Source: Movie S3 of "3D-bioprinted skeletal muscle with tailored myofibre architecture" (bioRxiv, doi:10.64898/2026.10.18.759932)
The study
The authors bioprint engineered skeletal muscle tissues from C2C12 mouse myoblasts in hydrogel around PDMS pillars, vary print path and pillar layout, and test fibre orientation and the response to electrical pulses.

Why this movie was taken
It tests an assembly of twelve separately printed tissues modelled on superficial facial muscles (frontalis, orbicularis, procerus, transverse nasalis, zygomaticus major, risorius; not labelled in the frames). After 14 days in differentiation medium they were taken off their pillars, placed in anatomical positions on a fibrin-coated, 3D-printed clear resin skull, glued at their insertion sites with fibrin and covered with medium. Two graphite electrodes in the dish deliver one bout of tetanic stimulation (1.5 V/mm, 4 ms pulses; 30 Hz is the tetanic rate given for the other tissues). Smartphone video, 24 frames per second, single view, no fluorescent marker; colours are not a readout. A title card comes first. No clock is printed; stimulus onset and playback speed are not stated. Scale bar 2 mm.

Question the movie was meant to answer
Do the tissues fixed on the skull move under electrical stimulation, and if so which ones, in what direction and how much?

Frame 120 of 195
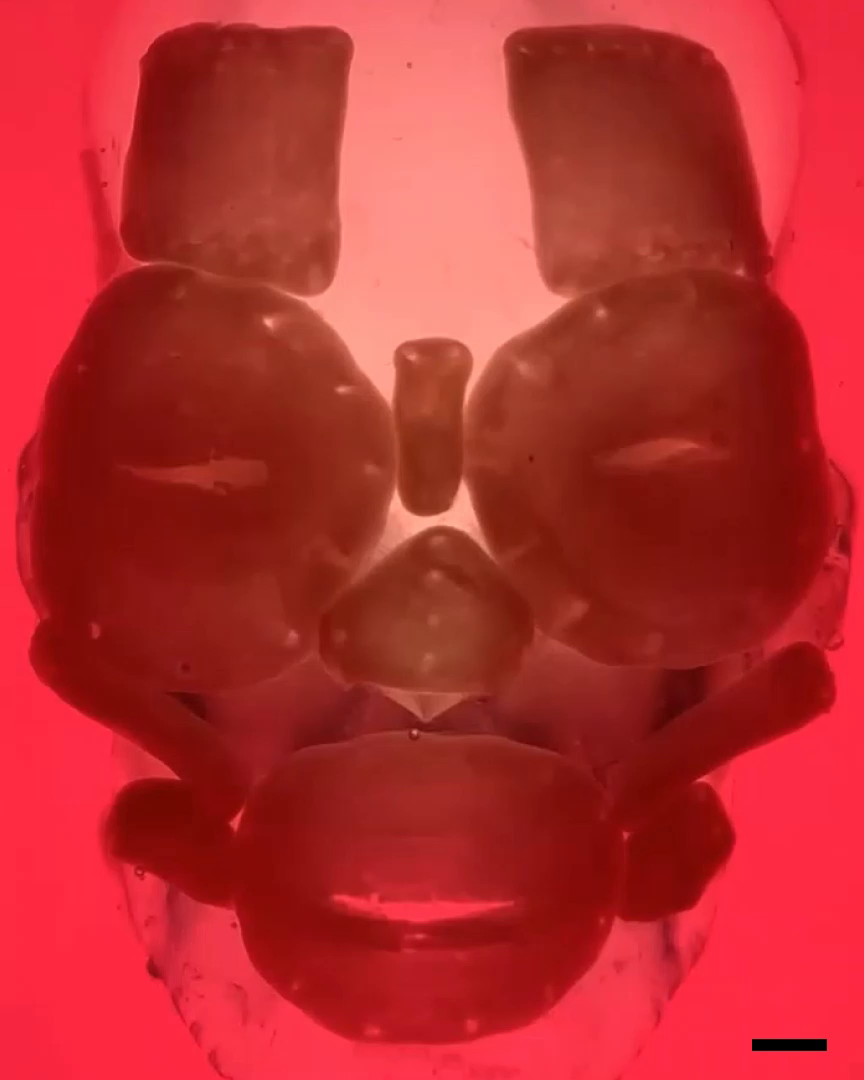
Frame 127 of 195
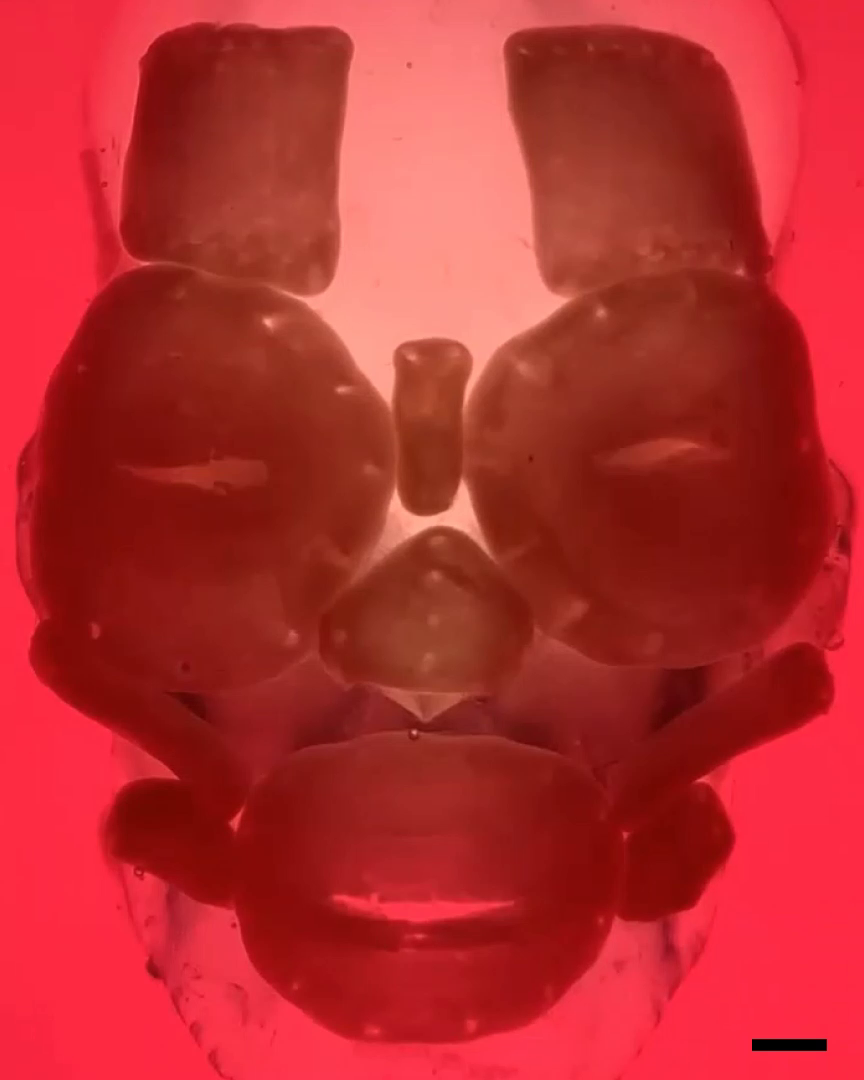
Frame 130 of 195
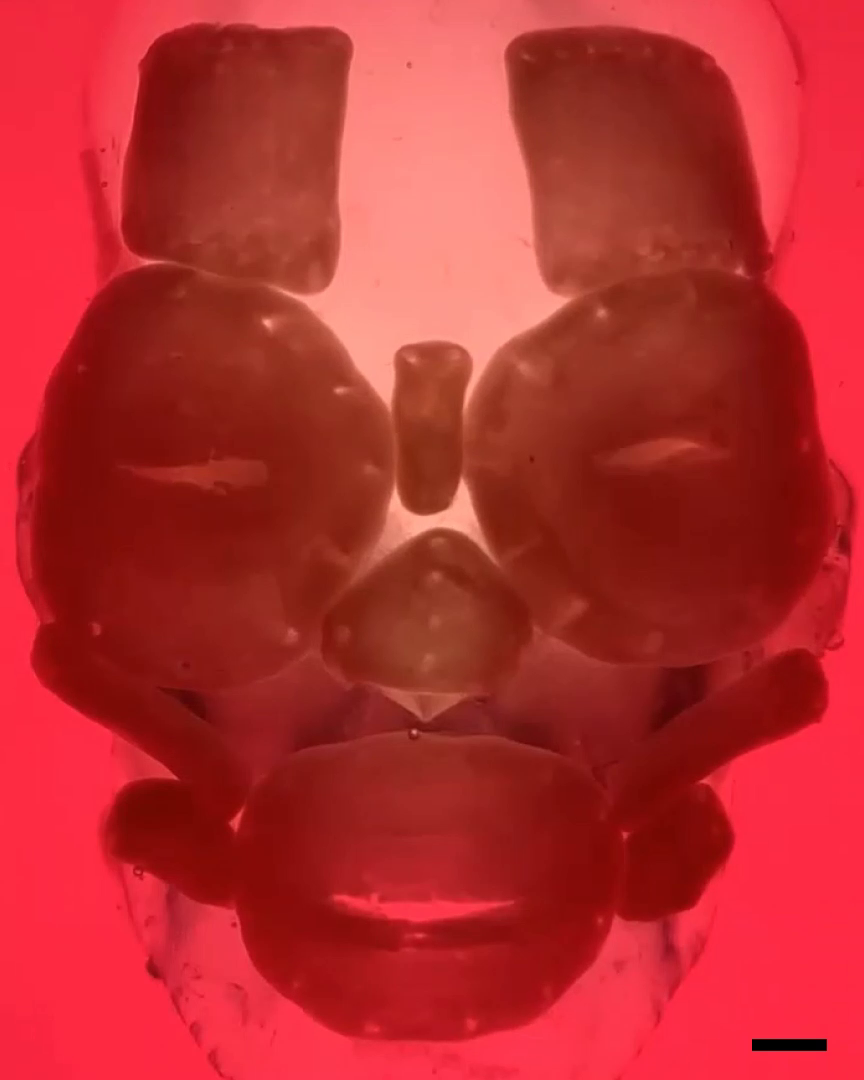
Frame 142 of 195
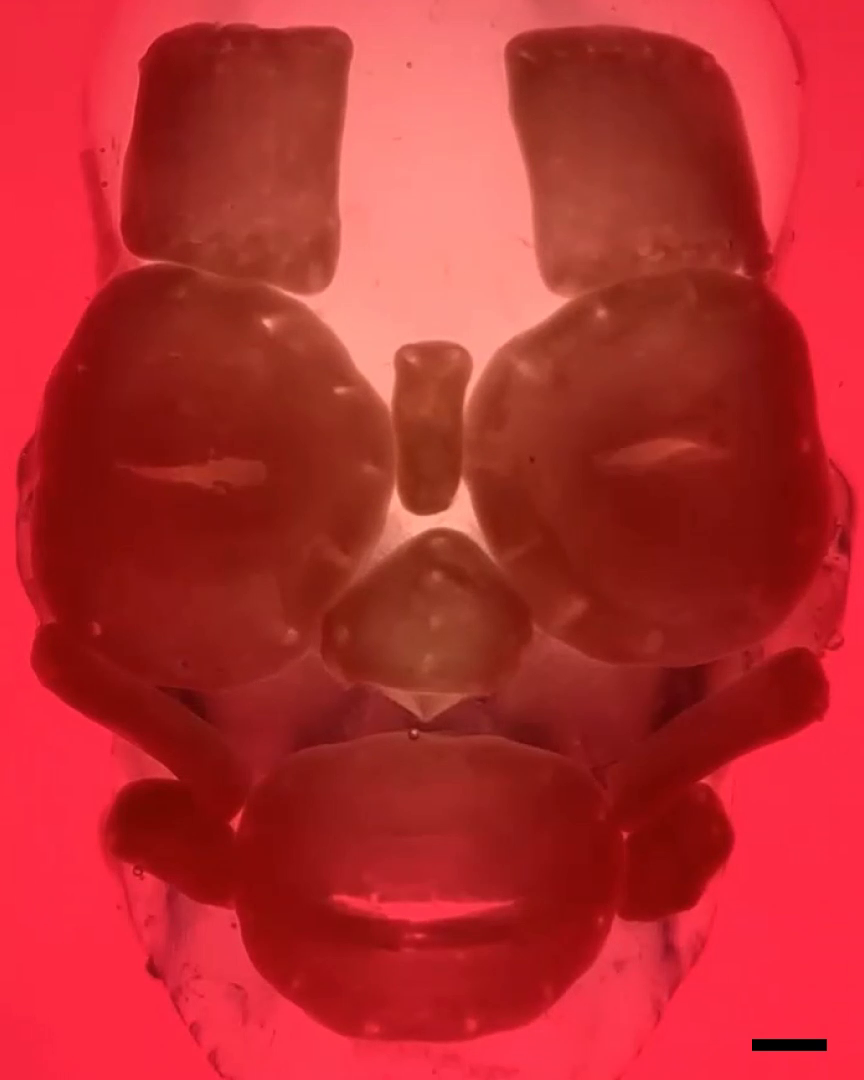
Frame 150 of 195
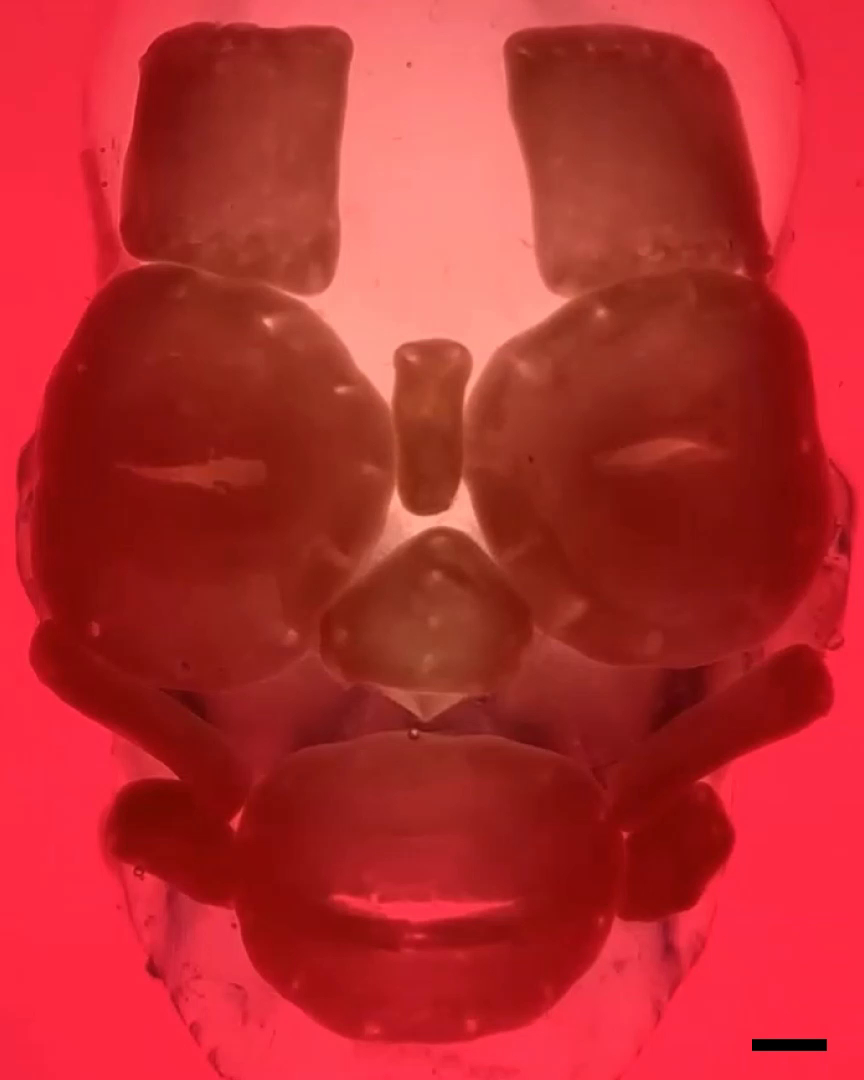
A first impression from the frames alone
The zygomaticus shortens in reverse: its outer (origin) end travels while the mouth corner stays put. Seen: from frame 127 the outer end of the left zygomaticus moves inward and down along the strap, up to about 0.25 mm, and partly returns from frame 145. The end at the mouth corner barely moves and the mouth ring is not lifted. The outer tip appears to project past the visible skull edge into open medium. Established: in a face this muscle arises from the zygomatic bone and moves the mouth corner. Inference: the graft contracts along its length, but gluing at the insertion leaves the origin as the free end, so the assembly has anatomical placement without anatomical action. The alternative is that the outer end is glued, but more weakly than the inner end.

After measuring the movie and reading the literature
Lab-grown smile muscle pulls its wrong end
When a lab-grown cheek muscle on a model skull is shocked, its cheekbone end moves towards a still mouth corner, the opposite of a smile, probably because that end was held less firmly, though how each end was glued is not recorded.

What is untested comes first: nobody recorded which end of each strap was glued or how firmly, and there is one view from the front. The cause is therefore inferred.

In a face the zygomaticus major is held at the cheekbone and draws the mouth corner (established anatomy); in MRI of smiling it shortens to about 86% as the corner moves laterally (PMC11281949). In Movie S3 the opposite end travels, in 2 of 2 straps. The left tip moves 0.25-0.36 mm inward and down and the right 0.08-0.16 mm, while mouth-corner landmarks move 0.01-0.04 mm. Tips and corners moved 0.015 mm or less before the pulse. The right side is weaker evidence: flow and an edge probe give only 0.05-0.07 mm. Along the left strap displacement falls from the tip to almost nothing by mid-strap, so the outer half shortens. The complete return at frame 160 appears to be an edit back to the starting still; up to 0.10 mm remained just before.

The direction repeats. In Movie S4, also on the skull, both tips move inward by 0.03-0.09 mm and both corners 0.01 mm or less. My earlier reading that S4 was nearly still is withdrawn: its method failed on the obvious frontalis contraction. In Movie S2, flat and without a skull, tips move about half a millimetre, but one of the two inner ends also moves about 0.3 mm with the mouth ring. In 6 of 6 strap recordings the outer end moves more; S3 and S4 may be the same preparation.

The best explanation is ordinary mechanics: a contracting strap draws in its less firmly held end. The freed frontalis in S4, whose lower edge rises about 2 mm, fits this, though it is one case in another muscle. The reader's narrower cause, that only insertions were glued, is weaker. 'Insertion sites' may mean all attachments, and of the 5 of 7 two-ended tissues that clearly move at the outer or upper end in S3, the procerus moves at its anatomical insertion. The flat dish also shows the same direction with no skull glue. Weak glue, no glue, some tilting and a built-in bias cannot be fully separated.

The paper has part of this: it says anchoring restricted contraction and did not reproduce behaviour in life, and Fig. 5D shows the outer ends moving in the flat array. What is left is a measured, modest caution: placement and fibre direction alone did not produce the facial action.

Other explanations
1. Outer end glued, but weakly or compliantly (the reader's alternative; a version of the best explanation). About 45%. For: fibrin was meant to fix muscles to the skull; S4 tips move less. Against: nothing direct. Not separable from 'unglued' in one view.
2. Out-of-plane swing of an overhanging tip seen as shortening. About 10% as main cause. For: single view; parts of the left tip differ (0.25 against 0.36 mm). Against: off-axis flow about 1 px or less; same direction in the flat dish.
3. Outer half intrinsically stronger or inner end passive. About 10%. For: 6 of 6 strap recordings favour the outer end. Against: fibres look alike along the length, one image, n = 1.
4. Ring traction. Under 5%. Against: corners still on the skull and displacement largest at the far tip. For, in S2 only: the right inner end moves with the ring.
5. Drift, compression, splice. Under 2% for the contraction: skull moves 1 px or less and motion precedes the edit. The 'complete' recovery is probably an edit.

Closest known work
Nearest: the source preprint 10.64898/2026.10.18.759932 (opened, via its PDF). Same: general caveat on attachment, outer ends moving in the flat array, frontalis freed at one end. Left as new: the measured end-for-end asymmetry of the zygomaticus on the skull.
PMC11281949 (opened, passages): MRI of zygomaticus major in people; smiling shortens it to 85.6% and the modiolus moves laterally. Same muscle; opposite end travels.
PMC12266124 (opened, passages): bioprinted C2C12 muscle with tendon-like anchors for force transfer. Same attachment problem; no face or skull.
PMC7127912 (opened, passages): muscle on two anchors bends a substrate; no face.
PMC13042981 (opening of abstract only): engineered tendons linking muscle to skeleton.

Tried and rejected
- My first draft said the S4 tips barely move (0.02-0.03 mm, dense flow) and used this as a negative control. Withdrawn: the same flow and a small-window tracker failed on the plainly moving frontalis, and four template sizes give 0.03-0.09 mm. S4 is a weaker repeat.
- The first draft's left frontalis 0.20 mm was total movement; along the muscle it is 0.06-0.08 mm.
- An S4 gap beside the left strap moves 0.03-0.10 mm towards the tip depending on template size. It is the edge of an opening, so not used as the inner end, but it runs against a fully still inner half.
- The edge probe on the left tip read 0 throughout, taken as a probe failure because template and flow both see the motion. One right-risorius inner value (0.203 mm before the pulse) is a tracking failure.
- 'Full recovery' at frame 160 rejected as real relaxation; S2 jumps similarly at frame 297, S4 does not.
- Literature searches found no biohybrid face with a reversed muscle; some were off-topic, so absence is weak evidence.

